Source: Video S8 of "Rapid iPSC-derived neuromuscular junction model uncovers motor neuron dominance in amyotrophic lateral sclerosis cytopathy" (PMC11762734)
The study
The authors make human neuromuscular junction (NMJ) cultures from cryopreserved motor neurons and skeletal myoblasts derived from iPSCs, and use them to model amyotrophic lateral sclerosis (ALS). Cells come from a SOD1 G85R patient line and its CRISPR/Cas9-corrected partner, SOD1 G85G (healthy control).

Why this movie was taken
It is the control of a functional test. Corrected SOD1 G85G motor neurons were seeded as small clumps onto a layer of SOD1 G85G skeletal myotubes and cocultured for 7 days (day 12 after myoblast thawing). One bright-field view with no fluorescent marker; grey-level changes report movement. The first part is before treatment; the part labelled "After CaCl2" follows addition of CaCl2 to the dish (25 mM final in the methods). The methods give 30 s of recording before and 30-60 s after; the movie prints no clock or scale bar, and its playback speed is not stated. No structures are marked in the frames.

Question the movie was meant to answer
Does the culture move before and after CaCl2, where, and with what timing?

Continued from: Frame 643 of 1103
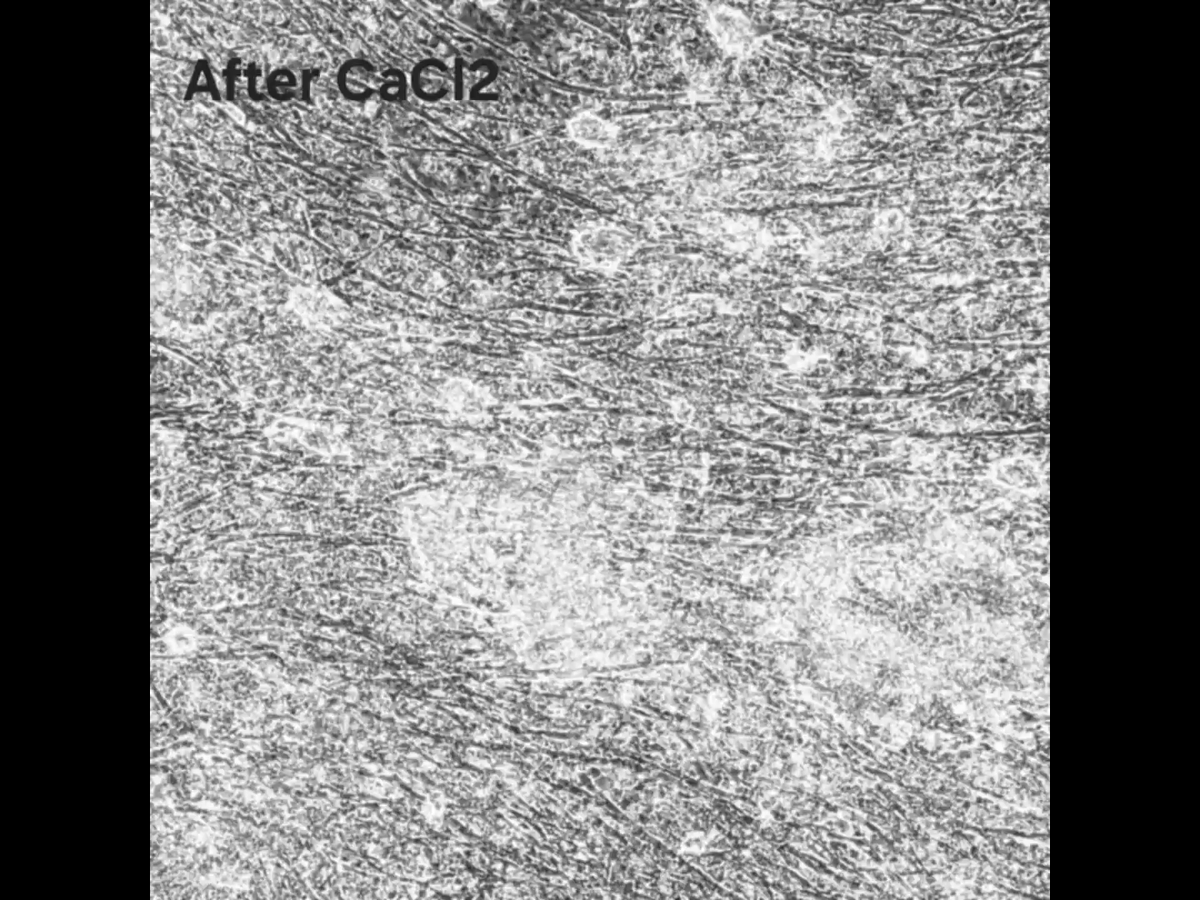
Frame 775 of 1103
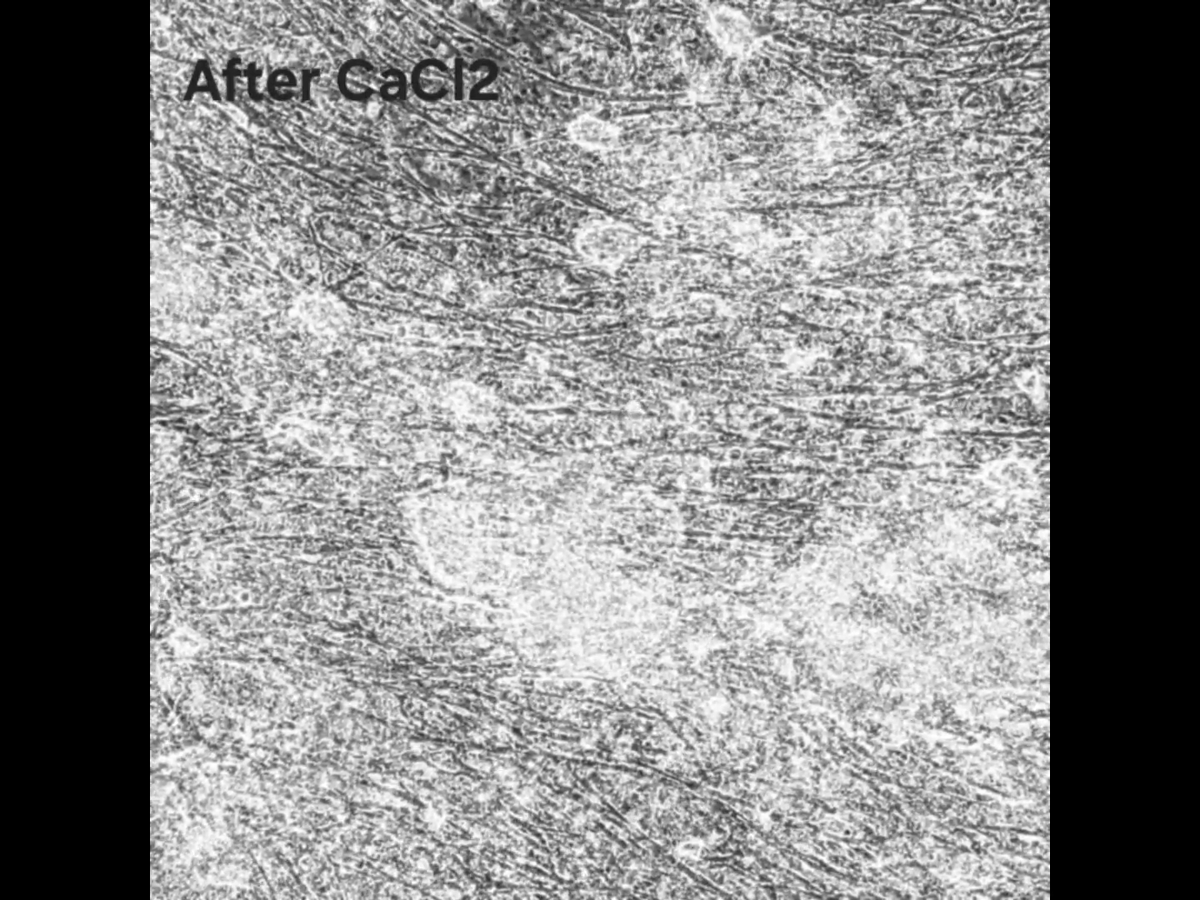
The myotubes begin to contract, abruptly and then repeatedly. After stillness to frame 681, the lower and middle fibres pull at 683-685. The movement reaches the mound with the branched process by about 691 and displaces much of that half by 0.2-0.6% of the field width, about 1% at most. The fibres then slide back and pull again at about 729-735 and 761-767. Among the transverse fibres beyond the pale patch, the first recoil is almost complete, so this is contraction and relaxation, not a stage or focus shift. Each pull takes under ten frames and the relaxation is slower.

The upper half, including both ring-like mounds and the region across from them, hardly moves in the first pull and joins at about 735-739, in the second. Added fibre groups suggest recruitment, through motor axons reaching threshold or by tugs from muscle already contracting. Beneath the cycles, a held displacement builds up, and the pale patch's rim and a small body at its corner change sharpness, so the layer also changes height.

Because the pulls start well after the last glare, a direct jolt from pipetting is an unlikely trigger. Calcium-boosted transmission and excitation of the muscle itself both remain possible.

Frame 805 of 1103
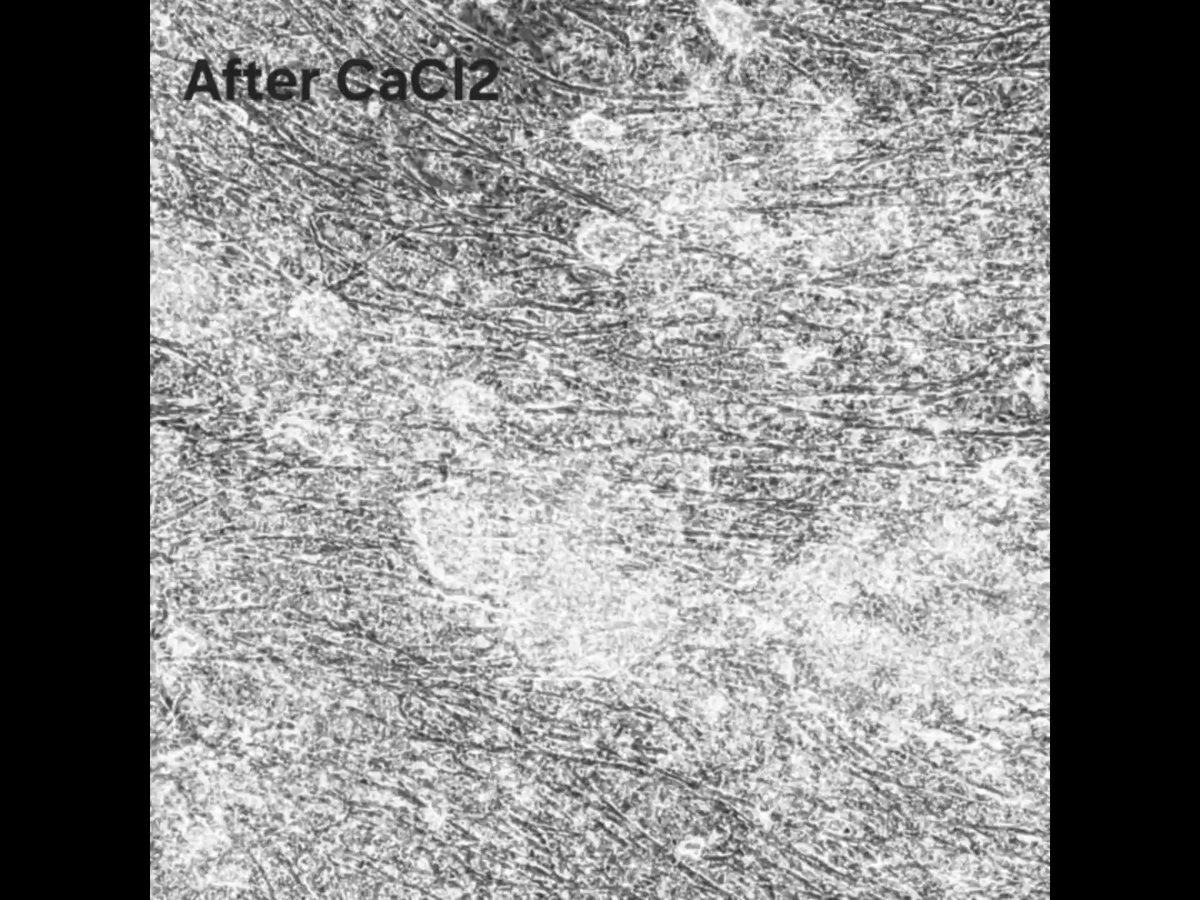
The myotubes finish one contraction cycle and start the next, and this time the upper half takes a much larger part. Until about frame 781 the layer stays pulled; then the transverse and lower fibres slide slowly back for some twenty frames, a clear relaxation. At about 801 they pull again, and fibres near the top margin give way or shorten at almost the same moment. The upper ring-like mound jumps along the fibres, the lower one moves less, and the mound at the top margin is drawn outward, away from them. The mound with the branched process has barely begun to move.

Relaxation followed by a new pull shows that these are separate contractions on top of a held displacement. The ring mounds and the top-margin mound moving in different directions within a few frames point to a fibre group that was mostly passive before and is now recruited. Calcium-strengthened transmission could bring in such a group when its motor neuron fires, or when more of its fibres reach threshold. Tension handed on by neighbouring muscle, or direct excitation of the fibres, could do the same. The movement does not tell these apart.

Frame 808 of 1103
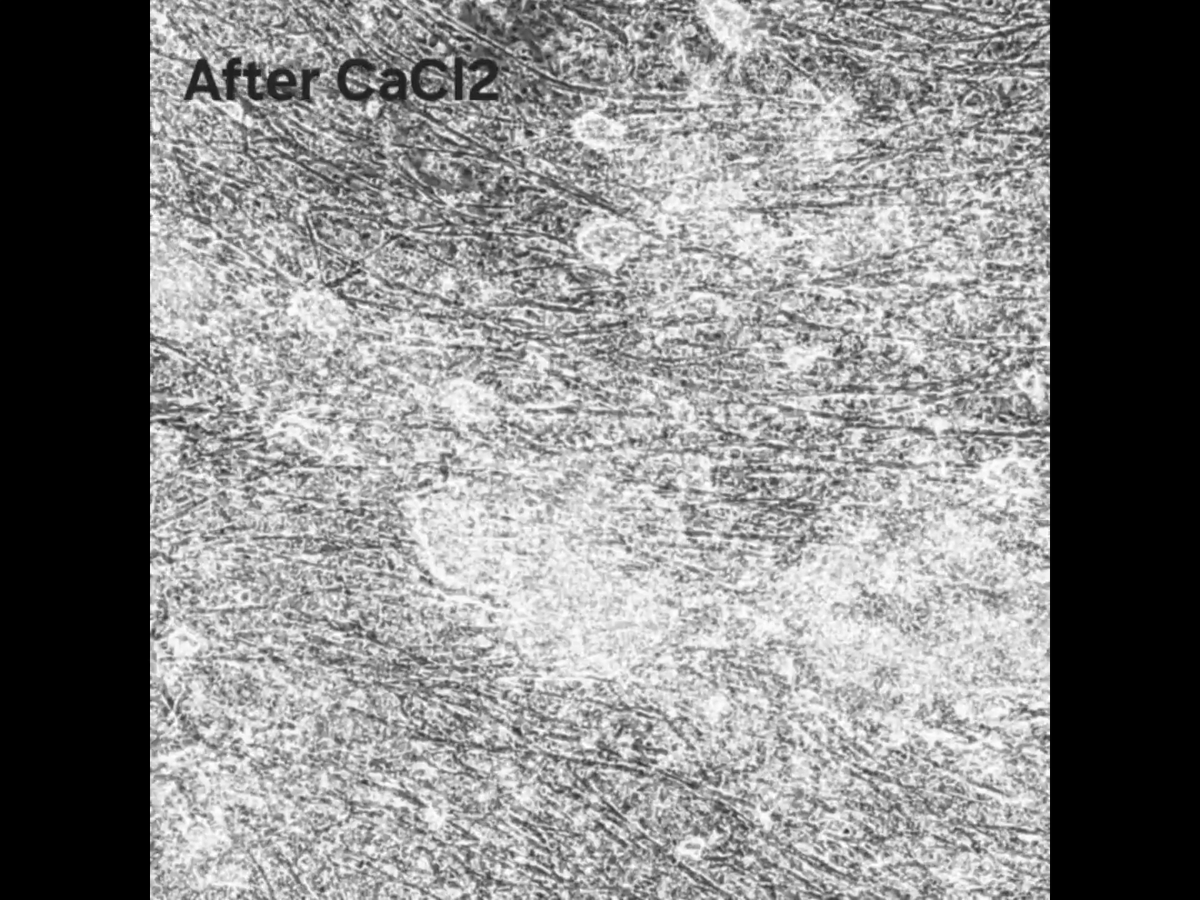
The current contraction is still developing, and it now reaches the mound with the branched process. That mound and the outer bend of its process slide away from the ring-like mounds, undoing roughly half of the displacement that earlier pulls had built up there. The upper ring-like mound keeps moving along its fibres in the same direction as before, the lower one moves little, and the transverse and lower fibres are shortening again after their relaxation.

So the upper corner is pulled one way while the region beside the ring mounds is pulled another, all within a few frames. Opposed pulls would follow if a second group of myotubes farther out has been recruited and is now winning a tug of war over the cells between them. A loss of tension or of attachment on the other side could also let the mound spring back. The delay of a few frames between regions fits either fibres reaching threshold at slightly different times or force spreading through the layer. Fibre contrast also changes, so tilting of the layer may contribute. Synaptic drive is possible but not shown.

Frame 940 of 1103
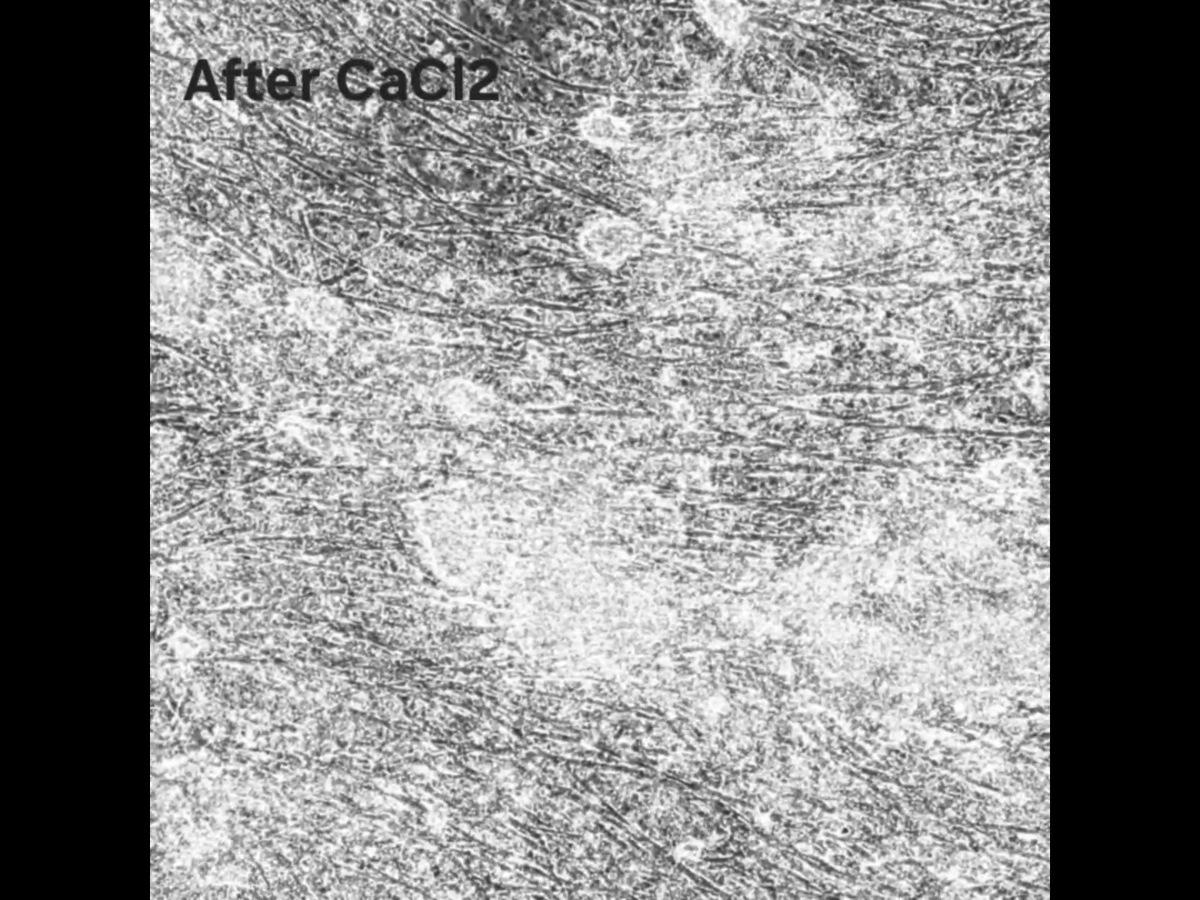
The myotubes contract and relax rhythmically through this interval. After the current pull has plateaued, the transverse fibres beyond the pale patch slide back and pull again at about frames 850, 895 and 930, about every 40 frames. Each pull is quicker than the relaxation before it. Fibres in the lower part and at both margins keep the same beat, within a few frames of one another. Both ring-like mounds join clearly at the first of these: they drift back before it, then are pulled beyond their former places. Later they mostly ratchet forward with little recoil, while the mound at the top margin moves outward.

A shared, fairly regular beat implies a common drive or close coupling between fibres. Motor neurons firing in bursts, with calcium-boosted release, would give it. So could myotubes that excite themselves and tug on one another; human stem-cell-derived myotubes can contract spontaneously in culture [PMC4672046], so rhythm alone does not prove transmission.

The incomplete recoil adds a second component, a held displacement that grows in the upper half. It could be residual tension in myotubes, slow pulling by unfused cells, or slippage of attachments.

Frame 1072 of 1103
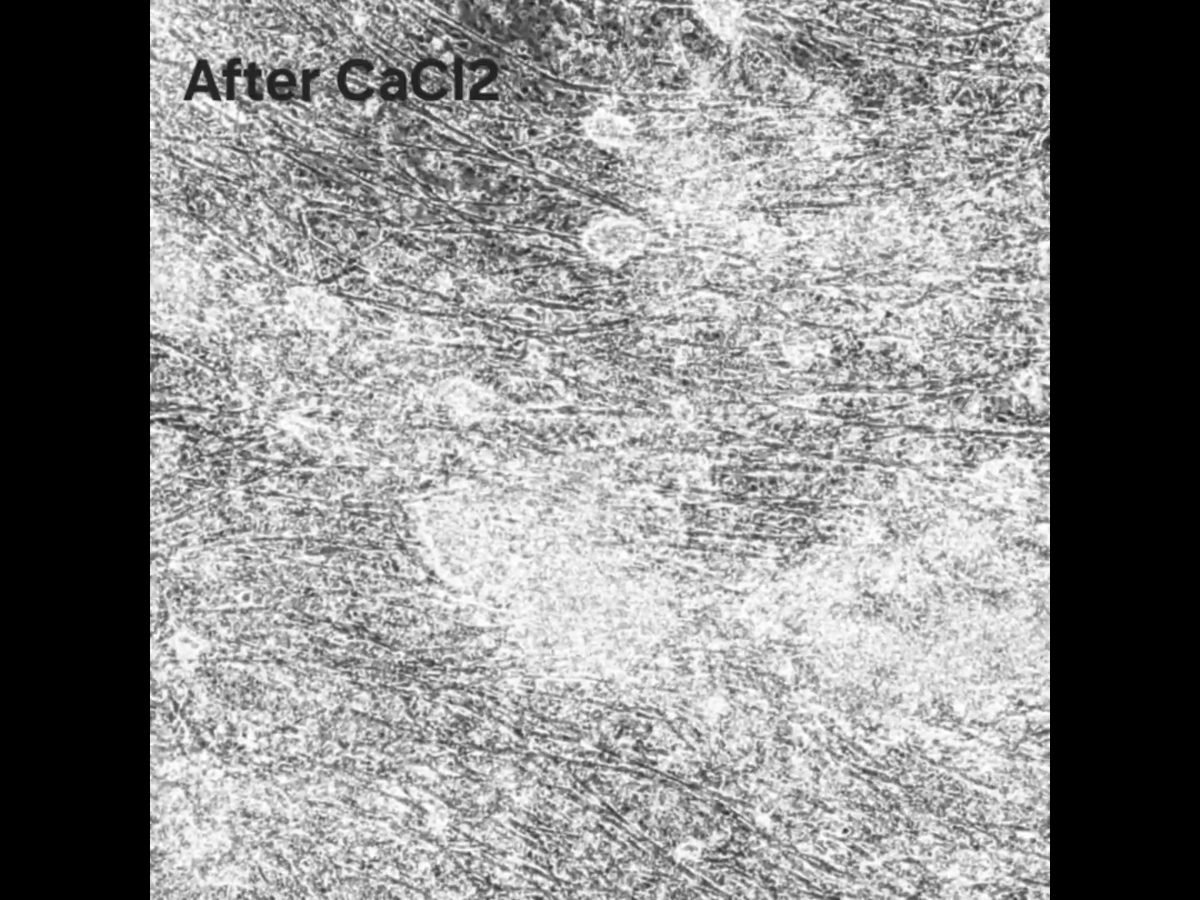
The myotubes keep beating, with three more cycles of slow relaxation and quick pull, the pulls coming near frames 971, 1009 and 1050. The beat remains close to 40 frames and is shared by the transverse fibres beyond the pale patch, the lower fibres and the small ring-shaped cell near the margin. In the transverse fibres that recoiled most earlier, the recoil is now only about half as large, so they spend more of each cycle shortened or have less slack to take up.

The upper half behaves differently. Both ring-like mounds ratchet farther along their fibres in small steps timed with the beat and hardly recoil, while late in the interval the small bright mound across from them starts to shift the opposite way.

Continuing beats argue that the drive has not failed as calcium equilibrates. Smaller recoil could mean that myotubes do not clear calcium fully between contractions, that tension is being held, or that the layer has stretched and no longer springs back. Unfused cells pulling with their own actomyosin, or osmotic shrinkage from the added salt (about 75 mOsm if the final concentration is reached), could add to the slow drift but not to the rhythm. Motor neuron drive remains likely but unproven.

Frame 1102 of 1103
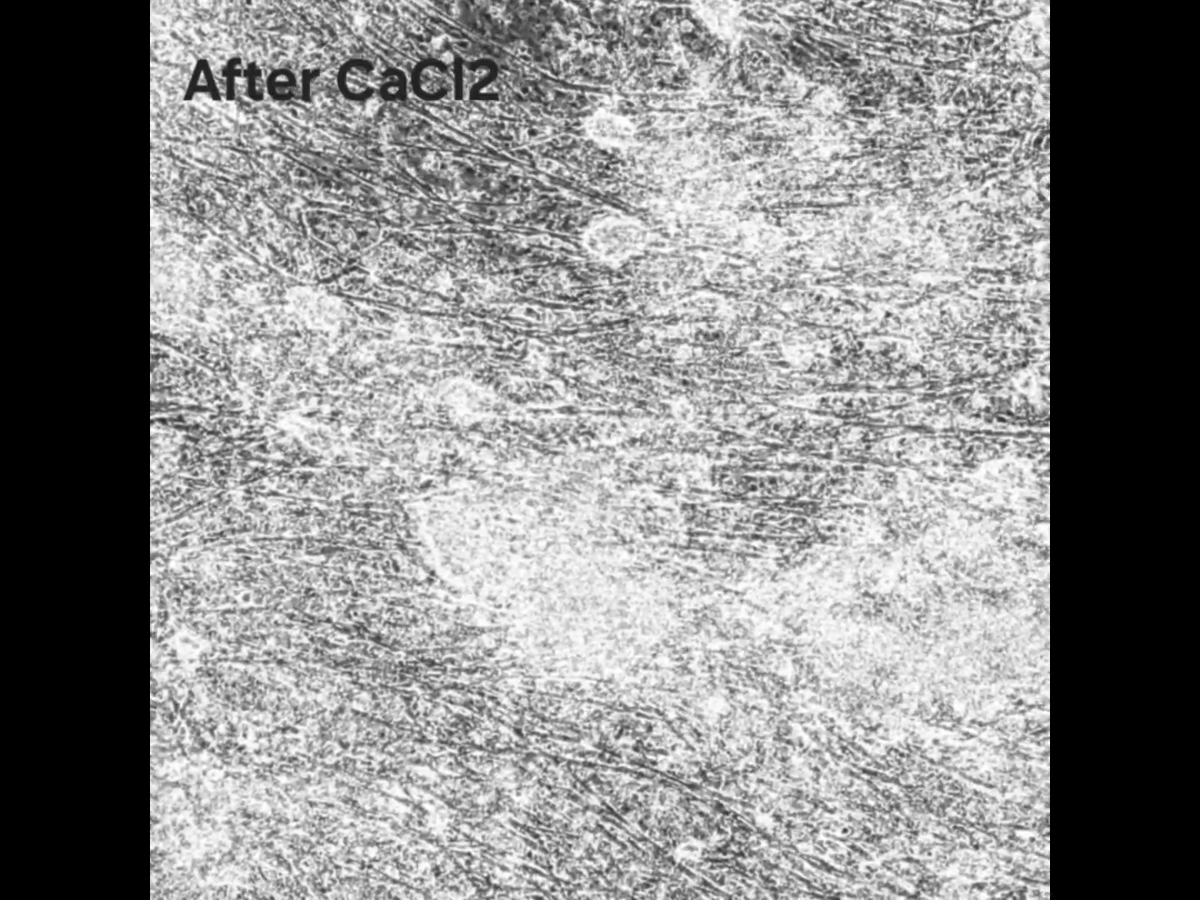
The myotubes are still beating as the recording ends, completing one more slow relaxation to about frame 1087 and one more quick pull. The transverse fibres beyond the pale patch, the lower fibres and the small ring-shaped cell near the margin move together in it. The upper ring-like mound slips back only very slightly and ends a little farther along its fibres than before. Neither the rhythm nor the held displacement has reversed.

Over the whole movie, the culture was quiet before treatment. One broad pull came during the pipetting and relaxed slowly; after a still period, rhythmic contractions began at about frame 683, drew in the upper half at 735 and 801, and continued about every 40 frames to the end, with a growing held displacement beneath them. That order fits muscle activated after calcium is added, and calcium-strengthened transmission from motor neurons is a reasonable cause. Spontaneous muscle excitation, direct calcium action or coupling between fibres could produce the same beat. A nicotinic blocker such as tubocurarine, or myotubes cultured without neurons, would help separate these.

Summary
At a working NMJ, motor neuron spikes open presynaptic calcium channels, acetylcholine depolarises the myotube, and calcium from internal stores shortens its sarcomeres. Extra outside calcium should increase release per impulse, although it also acts on muscle and raises firing thresholds.

Corrected SOD1 G85G myotubes form a dense, aligned layer bearing mounds that may include motor neurons. The layer is still from 61 to 333. Glare, probably from adding liquid, recurs from about 335 to 519. During it, at 349-361, the layer shifts in one broad, uneven pull, probably a contraction, which deepens until about 401 and then relaxes slowly and incompletely up to 681. "After CaCl2" appears at about 491. At 683 the lower and middle fibres contract abruptly and then relax and pull again, ten more times by 1103, with recoil minima near 729, 761, 801, 849, 895, 930, 971, 1009, 1050 and 1087. The upper half joins at 735 and, more strongly, at 801. Beneath the beats a held displacement builds, clearest in the ring-like mounds.

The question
Yes, the movie answers it for movement. Before CaCl2 no part of the layer moves by 0.1% of the field width at two-frame sampling. After it, the layer contracts rhythmically. The clearest pull-and-release is in the transverse fibres beyond the pale patch, shared by lower and marginal fibres; the upper half is recruited later and mostly ratchets with little recoil. Beats come every 32-48 frames, on average 40, starting about 190 frames after the label and 165 after the last glare. Seconds are not printed; if the 270 untreated frames are the full 30 s of the methods, a beat lasts about 4 s. The first pull, at 349-361, precedes the label, so fluid jolt and first calcium cannot be separated. The movie does not show that motor neurons drive the contractions; direct calcium action or spontaneous muscle activity could also do so.

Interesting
1. Many fibres share one beat (683-1103). Bursting motor neurons could pace it, as could self-exciting myotubes coupled mechanically; stem-cell-derived myotubes can contract spontaneously [PMC4672046]. Rhythm: sure; driver: a guess. Test with tubocurarine, tetrodotoxin, neuron-free myotubes, and simultaneous calcium imaging of neurons and muscle.

2. The pull during pipetting (345-365) and the first later contraction (681-701) move the lower and middle layer in nearly the same pattern (correlation 0.93), and the upper region follows both times, within ten frames at first and only at the second beat later. Discrete fibre groups are probably recruited in turn, perhaps motor units. Pattern: sure; innervation: a guess. Test by adding calcium-free saline as a fluid control, and by staining axons and acetylcholine receptors in the same field.

3. Recoil in the strongest fibres falls by about half between 850 and 970-1050 while held displacement grows. Incomplete calcium clearance, slow pulling by unfused cells, osmotic shrinkage or slipping attachments could cause it. Moderately sure of the pattern, unsure of the cause. Test with washout, an osmolarity-matched control and a skeletal myosin inhibitor.

